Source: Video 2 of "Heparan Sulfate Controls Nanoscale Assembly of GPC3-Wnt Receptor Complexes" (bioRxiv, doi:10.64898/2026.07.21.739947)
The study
GPC3 is a heparan sulfate proteoglycan held in the plasma membrane by a GPI anchor. The authors use super-resolution imaging, photobleaching and single-molecule tracking in cultured human hepatoma cells to study how GPC3 is arranged and how it moves, and how this relates to Wnt3a signalling.

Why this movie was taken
It is an example of the raw data for single-molecule tracking on HepG2 cells, with no mutant or drug treatment mentioned. GPC3 is sparsely labelled with the anti-GPC3 antibody YP7 carrying a far-red ATTO647-type dye (the methods describe a YP7 Fab fragment at 12 pM; the caption says YP7-ATTO647 at 200 pM). One greyscale channel, one panel; bright means dye signal. HILO (highly inclined thin illumination) microscopy, single focal plane, 20 ms per frame, 1,200 frames, about 24 s; many frames in the file appear to be repeats. No clock is printed. Scale bar 2 µm.

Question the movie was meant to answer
How do individual labelled GPC3 molecules behave on the cell surface over time?

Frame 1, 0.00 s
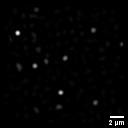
Each spot is probably one or a few glypican-3 molecules on the surface of a HepG2 cell, reported by dye-carrying YP7. GPC3 has a folded protein core, heparan sulfate chains near the membrane and a lipid (GPI) anchor in the outer leaflet only. With no cytoplasmic tail, it cannot grip the actin cortex directly, so a free molecule should diffuse in the membrane. Its motion could still be slowed by partners, clustering, ordered lipid domains, or cortex-anchored transmembrane proteins acting as obstacles. In other work, GPC3 binds Wnt and Frizzled and promotes Wnt signalling, so its mobility could affect how often it meets them. The experiment asks which molecules wander, stay confined or stop.

At this instant, about a dozen labelled molecules lie well apart across roughly 18 µm, so each can be followed. The sparseness reflects the picomolar label; most GPC3 is presumably dark. Several spots are compact and bright, as expected of molecules that barely moved during the 20 ms exposure. Others are dim and elongated, perhaps smeared by faster diffusion, though two close molecules or a slightly defocused membrane would look similar. Brightness differences could also reflect dye number, so they do not yet show clustering. One frame cannot establish mobility.

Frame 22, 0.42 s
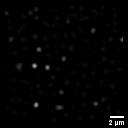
Within this half second the labelled GPC3 separates into molecules that hold their place and molecules that wander. At least four stay within about 0.2 µm of where they began, too little for free diffusion of a GPI-anchored protein, so they are probably held by partners, clusters or confining membrane, although label stuck to the glass would look the same. Two others end about 0.7–0.9 µm from their starting points, moving in uneven steps consistent with diffusion in the outer leaflet. The mixture suggests the anchor permits movement and something local restrains a subset.

The brightest spot vanishes within 0.08 s. Bleaching, blinking, Fab release or movement out of focus could all do this, so it does not show internalisation. A stationary neighbour dims sharply in the last frame without shifting, which points to dye loss or blinking.

The two broad spots stay put, so the smearing by fast diffusion suggested earlier is less likely than closely spaced molecules or defocus.

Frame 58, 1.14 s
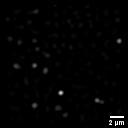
Most of the restrained GPC3 stays restrained for more than half a second, so its hold outlasts many 20 ms exposures. Several molecules, including the brightest, remain within about 0.25 µm of their earlier positions, as partners, a cluster or a confining membrane patch would cause; label stuck to the glass is still possible.

Others explore. One first shifts slightly, then drifts roughly 0.8 µm, nearly fading out before it returns nearby. Another holds, then moves about 0.5 µm while a dim neighbour closes from about 1.2 to 0.7 µm. This approach does not show binding, because independent diffusion would also produce it.

The brightest spot strengthens severalfold without moving, then partly dims. Dye photophysics, a small change in focus or binding of another label fits better than lasting GPC3 accumulation.

The broad left-hand spot stretches, then compacts, which favours two close molecules or motion within a small region over simple defocus.

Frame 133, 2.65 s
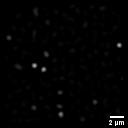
GPC3 can change from wandering to local restraint within a second. The isolated molecule far from the others has roamed over about 0.8 µm since the start. It now leaps about 0.9 µm in under 0.2 s, ending at 1.40 s, and then mostly stays within about 0.5 µm. Label stuck to glass would not do this; capture by a partner or entry into a membrane compartment would, though a random walk can also slow by chance. Other molecules have now been restrained for over a second. One of them, the right-hand molecule of the central pair, holds its place and then drifts about 0.4 µm late on.

Encounters look brief. Two lower molecules approach from about 1.4 to 0.8 µm, then separate to 1.2 µm. The close pair noted earlier becomes one elongated spot and then one dim one, with no brightness gain, so nothing suggests a lasting complex; the partner's dye may have gone dark.

The brightest molecule drops sharply between 1.40 and 1.64 s but persists at the same site. This fits dye loss or blinking, and argues against the whole molecule leaving the membrane.

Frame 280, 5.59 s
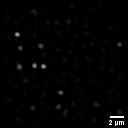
GPC3 molecules move mostly to and fro along narrow paths over these three seconds, which points to confinement as well as firm holding. The right-hand molecule of the central pair shuttles repeatedly along about 0.7 µm and ends about 0.4 µm from its start, while its neighbour stays put. The isolated molecule far from the others shuttles along about 0.9 µm. Both scatter several times less across the path than along it, and cell drift cannot explain this beside a still neighbour. A strip between cortex-anchored obstacles, or a membrane fold or thin protrusion, would guide a GPI-anchored protein this way; the movie does not show which.

One molecule above the pair travels about 1.0–1.3 µm in 1.5 s, then lingers within roughly 0.4 µm. Ordinary diffusion followed by trapping would give this. A dim, restrained neighbour stays near the start of its path, so the two could be confused early on.

At the upper left, a bright signal is present at 4.61 s, missing at 5.09 s and back within about 0.1 µm at 5.59 s. Dye blinking at a held molecule is the simplest reading, though defocus or new label binding is possible. Lost signal therefore need not mean lost GPC3.

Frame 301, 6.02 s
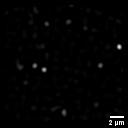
A long-held GPC3 molecule seems to come loose just before its signal ends. The lower molecule, within about 0.1 µm of one site for almost 5.8 s, shifts about 0.3 µm between 5.81 and 5.97 s without clear dimming, and is gone by 6.02 s. Release from a partner or trap, followed by fast escape or movement out of focus, would look like this, although its dye could have bleached during a small shift. Glass-stuck label is unlikely at this site.

In the central pair, the right-hand molecule creeps about 0.45 µm, with one small reversal, while its neighbour 1.3 µm away does not move. The two are therefore not moving as one unit, and drift of the whole cell or stage cannot explain the movement. Hindered diffusion or a slowly moving partner would.

The isolated molecule becomes at least twice as bright by 5.81 s while still shuttling along about 0.8 µm, so the brightening does not mean it has stopped. A focus change, dye behaviour or a second label could cause it; clustering is not shown.

Near the top, a signal repeatedly fades and returns within about 0.25 µm, again suggesting blinking. The bright upper-left signal disappears between 5.73 and 5.81 s without moving first, where bleaching, blinking or Fab release is likelier than escape.

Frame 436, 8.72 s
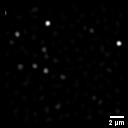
Two GPC3 molecules about 1.0–1.7 µm apart keep different mobility over this interval, so the restraint is local. In the central pair, the left molecule stays within about 0.1 µm throughout, as firm binding or glass-stuck label would give. The right one shifts back and forth over almost 1 µm, yet finishes only about 0.2–0.3 µm from its start. This suggests a soft boundary, perhaps cortex-anchored obstacles, or repeated brief capture. The isolated molecule, now steadily bright, keeps to its narrow path, shuttling along about 0.75 µm.

The upper molecule moves about 0.4 µm and returns, then brightens severalfold almost in place by 8.72 s; dye or focus changes can explain that without clustering. Below it, a wanderer comes within about 1 µm of a dim, stationary molecule, but they do not merge.

At the upper left, a signal returns at about 7.5 s, is missing from about 8.0 to 8.3 s and comes back within about 0.1 µm, again probably a blinking dye on restrained GPC3.

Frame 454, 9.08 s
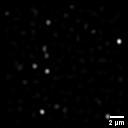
GPC3 molecules mostly hold still over these 0.36 s. The formerly mobile right-hand molecule of the central pair stays within about 0.2 µm, suggesting repeated capture rather than steady roaming within a boundary, though the interval is short. Just above, another molecule jitters within about 0.35 µm while its neighbour, 1.0–1.3 µm away, stays within 0.15 µm; they never merge.

Near the lower edge, a bright signal appears at 9.02 s and strengthens in place by 9.08 s. A dim signal about 1 µm away came just before, so a fast molecule may have stopped and become sharper, but separate label binding, blinking or a focus change would look the same. Nearby, a second signal appears about 1 µm from a restrained molecule, then sits about 1.3 µm away, with no sign of association.

The upper-left molecule brightens, then vanishes by 8.84 s without moving first, fitting dye loss or blinking. The top molecule flickers back down in place, making lasting recruitment an unlikely cause of its earlier brightening.

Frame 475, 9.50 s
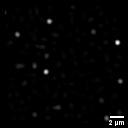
GPC3 molecules remain locally restrained, and the molecules that do move travel only a few tenths of a micrometre. The right-hand molecule of the central pair stays within about 0.35 µm, extending its hold and suggesting a fairly stable capture. Above it, one molecule wanders about 0.5 µm while its neighbour stays within 0.15 µm, so their membrane surroundings or partners probably differ.

Near the lower edge, two labelled molecules about 1.3 µm apart appear as a linked arc at 9.14 s, then as one broad signal near the first. The signal gains no clear brightness, so association is possible but unproven; the second molecule may simply have gone dark or moved away.

The bright lower signal is lost by 9.22 s without moving first, while another label appears at the upper left by 9.14 s and holds within about 0.1 µm. The top molecule nearly disappears at 9.30 s and is back by 9.36 s, about 0.2 µm away, most simply a blink at restrained GPC3 rather than removal from the membrane.

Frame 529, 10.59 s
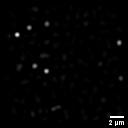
GPC3 molecules can share a small area without forming a lasting complex. Above the central pair, the wanderer closes from about 1.6 µm to about 0.6 µm from its restrained neighbour by 9.86 s. The signals then alternate between elongated and separate, about 1 µm apart at 10.41 s. This suggests brief encounters in one membrane region, though identities become ambiguous once they overlap. Near the lower edge, the broad signal becomes one compact spot at 9.86–10.05 s, then reopens into two linked signals. The second molecule noted earlier may therefore have been close by or dark; shared confinement explains this as well as binding.

The central pair stays held, with the right molecule within about 0.2 µm for another second. The top molecule is missing at 10.05 s, reappears near its old site, then shifts about 0.4 µm by 10.41 s, so its restraint is not permanent.

A compact signal by 10.59 s, about 2 µm from the upper-left molecule, could be new label binding, dye recovery or arrival from elsewhere.

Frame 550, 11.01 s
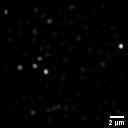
GPC3 molecules that had been restrained now move in several ways, while the central pair stays held within about 0.15 µm, so stage drift is not the cause. The top molecule creeps about 0.5 µm, which slow diffusion or a moving membrane compartment could explain. The isolated molecule runs about 0.7 µm along its path, over half of it between 10.87 and 10.95 s, as escape from one holding place toward another would look, though chance diffusion remains possible.

Above the pair, the elongated signal resolves into two about 1.2 µm apart, one brightening in place by 11.01 s. This weakens the case for a lasting complex between the wanderer and its neighbour.

The upper-left molecule, held for almost two seconds, shifts about 0.3 µm while dimming and is gone by 11.01 s. This argues against glass-stuck label there; dye loss or release into faster motion could have ended the track. The compact signal near it appears to leap about 0.9 µm in 40 ms at 10.63 s and is gone by 10.67 s. A fast, unheld molecule would do this, although two labels flashing in turn would look the same.

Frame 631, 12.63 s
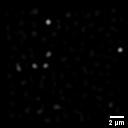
GPC3 restraint breaks one molecule at a time. The right-hand molecule of the central pair, held for about 2.5 s, comes loose after 11.55 s: it travels about 0.75 µm by 12.11 s and then keeps roaming within about 0.5 µm, while its neighbour stays within 0.1 µm. Its hold was tighter and longer than its own usual step size would give by chance, so a real but reversible trap or partner is likely.

The isolated molecule does the opposite. It completes its run by about 11.3 s and then stays within about 0.2–0.3 µm along its path, as recapture would look. Its signal now reaches the edge of the recorded field, so its sideways motion cannot be judged.

The left molecule of the pair brightens about twofold for 0.1 s around 11.2–11.3 s without shifting, while the wanderer, more than 1 µm away, drops out briefly. Dye behaviour explains this better than an encounter.

Near the lower edge, one molecule drifts about 1 µm away while its neighbour stays put, widening their gap to about 2 µm. If these are the linked pair noted earlier, this argues against a lasting complex.

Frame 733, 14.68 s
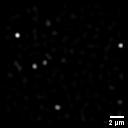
GPC3 molecules show three behaviours side by side here: holding, local shuttling and net travel. In the central pair, the left molecule stays within about 0.1 µm, while the right one, freed earlier, keeps shuttling within about 0.8 µm. Its release has therefore not become wide escape, probably because obstacles or repeated brief capture retain it. The isolated molecule leaves its holding place, shifting about 0.7 µm by 13.65 s; it is back near its start at 14.44 s, then shifts again. Diffusion within one compartment fits as well as alternation between two sites. Its signal is cut off by the edge of the recorded field, so only motion along that edge can be read.

A dim lower-right molecule, if it is one molecule throughout, drifts about 1.3 µm in two seconds. Diffusion with few barriers or slow carriage by a partner could explain it.

Two labels appear and stay put: one at the upper left by 13.99 s, the other near the lower edge from 12.97 s until its loss by 14.68 s. Fab binding or dye recovery on already restrained GPC3 is likelier than arrival.

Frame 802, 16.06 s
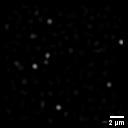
GPC3 molecules keep roaming inside small territories. The isolated molecule moves out and back by about 0.6 µm, within the stretch it has been using. Its signal is cut off by the edge of the recorded field throughout, so its apparent lack of sideways movement cannot be taken as a narrow compartment here.

In the central pair, the left molecule stays within about 0.1 µm while the right one roams within about 0.5 µm. A dimmer neighbour above stays about 1.0–1.3 µm from the right one without merging, so there is no sign of a complex.

The lower molecule becomes two to three times brighter and more compact by 15.04 s, within about 0.4 µm of its earlier place. Slower motion, better focus or a second label would do this, so it does not prove that GPC3 gathered there.

The top molecule shifts about 0.5 µm, nearly disappears at 15.84 s and is back nearby by 16.06 s, again resembling a blink. At the lower right, an intermittent signal shifts a few tenths of a micrometre and ends brighter, if it is one molecule. The bright upper-left signal is gone by 14.92 s; dye loss or Fab release is likelier than GPC3 removal, though escape between frames remains possible.

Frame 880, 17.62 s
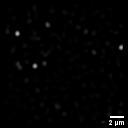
GPC3 molecules mostly stay in their territories, but one makes a wider excursion. In the central pair, the left molecule stays within 0.1 µm. The right one, dimming, crosses almost 1 µm between about 16.9 and 17.4 s and then lingers on the side nearer its neighbour. It moves over neighbouring patches rather than one fixed spot, as leaky barriers or brief capture would allow.

The isolated molecule moves about 0.7 µm in one direction, lingering from 16.84 to 17.36 s. Temporary capture would look like this, though chance diffusion could do it; the edge of the recorded field still hides any sideways motion. The top molecule nearly disappears at 16.58 s, returns nearby, then drifts about 0.6 µm, so its hold has loosened. The molecule above the right one dims and smears after 16.06 s, as release into faster diffusion or dye dimming would look.

The lower molecule dims in place, while the lower-right one brightens, then is lost by 16.58 s. These losses probably reflect the dye.

New bright signals at 17.36 and 17.62 s lie about 3 µm apart, too far for typical GPI-anchored diffusion, so they are probably different molecules.

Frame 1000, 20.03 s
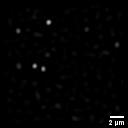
A mobile GPC3 molecule probes a held neighbour's surroundings and leaves without sticking. In the central pair, the right molecule closes from about 1.4 µm to about 0.4–0.5 µm near 18.75 s, slips part of the way round, and comes as close again near 19.2 s, when the two signals fuse into one short bar. By 20.03 s it has retreated to about 1.3 µm on a different side. The left one stays within about 0.1 µm. At 0.4–0.5 µm the proteins need not touch, so this rules out lasting binding here but cannot show or exclude brief contact. The close phase lasts about 0.6 s, and ordinary slow diffusion past a stationary molecule would produce it.

The isolated molecule moves about 0.6 µm out, returns by 19.63 s, then steps about 0.5 µm largely sideways, away from the edge of the recorded field. Its territory, or a neighbouring one it can reach, is therefore not a single thin line.

The top molecule shifts about 0.3 µm and then stays within about 0.3 µm, suggesting recapture, while its brightness rises and falls severalfold. The upper-left molecule creeps about 0.4 µm, so glass-stuck label is unlikely.

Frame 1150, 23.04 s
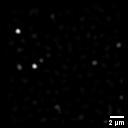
GPC3 confinement looks leaky: the mobile molecule of the central pair now ends about 1.2 µm from where it was at 20.03 s. It passes around its held neighbour at about 0.9–1.4 µm without joining it, so its territory is wider than the 0.6 µm suggested earlier, or it has crossed into an adjoining one. The neighbour still stays within 0.1 µm. The isolated molecule roams over about 0.9 µm, now sideways as much as along its old path, and is dimmer than before.

The top molecule also seems to relocate. Its signal is lost by about 20.5 s, and one returns by 20.8 s about 0.7–0.8 µm away, then remains near the new place. The same molecule escaping and being recaptured would give this, but a different molecule could have appeared.

Elsewhere the label flickers over restrained GPC3. A lower-right signal is bright at 21.03 s, dim, bright again at 22.04 s, then lost by 23.04 s, all within about 0.25 µm. The upper-left molecule almost disappears at 21.03 s, returns within 0.2 µm and ends severalfold brighter. Blinking or focus changes explain this better than recruitment.

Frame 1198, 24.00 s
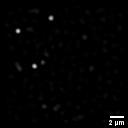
GPC3 ends the movie as it began, with restrained and mobile molecules side by side. In the central pair, the left molecule again stays within 0.1 µm, while the right one shifts by up to about 0.5 µm without joining it. The bright upper-left molecule now holds within about 0.15 µm, so its earlier creep has given way to firmer capture. The top molecule stays within about 0.5 µm and brightens severalfold, which dye or focus changes explain without clustering.

The isolated molecule, followed since the first frame, moves about 0.5 µm, brightens from 23.54 s and is lost after 23.74 s. Bleaching, label release or escape could end its track. A signal to its left flickers out and returns within about 0.3 µm, again like blinking at restrained GPC3.

The broad left-hand signal again stretches to over 1 µm, as it has repeatedly, without leaving its place. One GPI-anchored molecule would rarely cover that in 20 ms, so two close molecules sharing a small area are likelier.

Overall, the movie suggests local, leaky and reversible restraint, but cannot separate partner binding from membrane barriers, or show any link to Wnt3a.

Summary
Glypican-3 is held in the outer leaflet of the HepG2 membrane by a lipid anchor. It has no cytoplasmic tail, so anything restraining it must act through partners, clusters or membrane barriers. From 0.42 s, labelled molecules divided into held and mobile ones. The left molecule of the central pair stayed within about 0.1 µm through 24.00 s, while its neighbour moved independently, ruling out cell or stage drift.

Mobile molecules shuttled over 0.7–1 µm within a few seconds; at 2.65–5.59 s two of them did so along narrow paths. Restraint was reversible. A lower molecule, held for almost 5.8 s, shifted about 0.3 µm just before its signal ended. The right molecule of the pair was held from about 9 s, came loose after 11.55 s, approached its neighbour to about 0.4–0.5 µm at 18.7–19.2 s, left without joining it, and by 23.04 s had shifted about 1.2 µm from its place at 20.03 s. Other pairs approached or overlapped, with no clear lasting complex. Many signals vanished or returned in place, probably through dye blinking, bleaching or label exchange rather than GPC3 removal.

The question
The movie answers this partly. Individual GPC3 molecules behave differently from one another: some hold still, some roam locally, and some switch. The central pair shows this best, at 5.59, 10.59, 12.63 and 18.7–23.04 s. The isolated molecule was followed from the start to 23.74 s and stayed within a stretch of about 1.9 µm, although from about 11 to 20 s the edge of the recorded field cut off its signal and hid its sideways motion.

The steps of these two long-lived mobile molecules correspond to diffusion at roughly 0.06–0.07 µm²/s. That is several times slower than the 0.37–0.90 µm²/s median values of two other GPI-anchored proteins in their mobile periods, which also stop for seconds at a time [PMC5691105]. Free diffusion at this rate would usually have spread their positions about twice as widely in 24 s, so barriers or repeated capture probably add to the slow steps.

Two molecules do not give population fractions, identities blur when molecules overlap or blink, and the movie cannot identify what restrains GPC3. Label stuck to glass could explain the stillest spot, but in the study's companion recording, on another hepatoma line, label was very rare on the cell-free area. No Wnt3a comparison is shown, so this movie says nothing about signalling.

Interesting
1. Some sites regain signal. The upper-left site is bright at 0.00, 5.59, 10.59 and 24.00 s, within about 0.5 µm, with dark gaps of up to about 3 s between. It could be a GPC3-rich patch, or one blinking molecule. Confidence is moderate for recurrence, low for a patch. Dense super-resolution imaging of the same cell, with GPC3-knockout controls, would test this.

2. Held molecules can be released and may be recaptured, notably in the central pair (9.08–12.63 s), where the hold was tighter than chance pauses of a free molecule with the same step size. Transient binding or leaky cortical compartments could explain this. Confidence is moderate. Actin disruption, heparan sulfate removal, and tracking a GPI-anchored control protein would help separate these causes.

3. The left-hand signal stays broad and changes shape from moment to moment throughout, without leaving its place. Two GPC3 molecules may share one small territory, though one fast molecule in a small compartment is possible. Confidence is low. Two-colour monovalent Fab tracking would test for correlated motion and avoid cross-linking by a bivalent antibody.

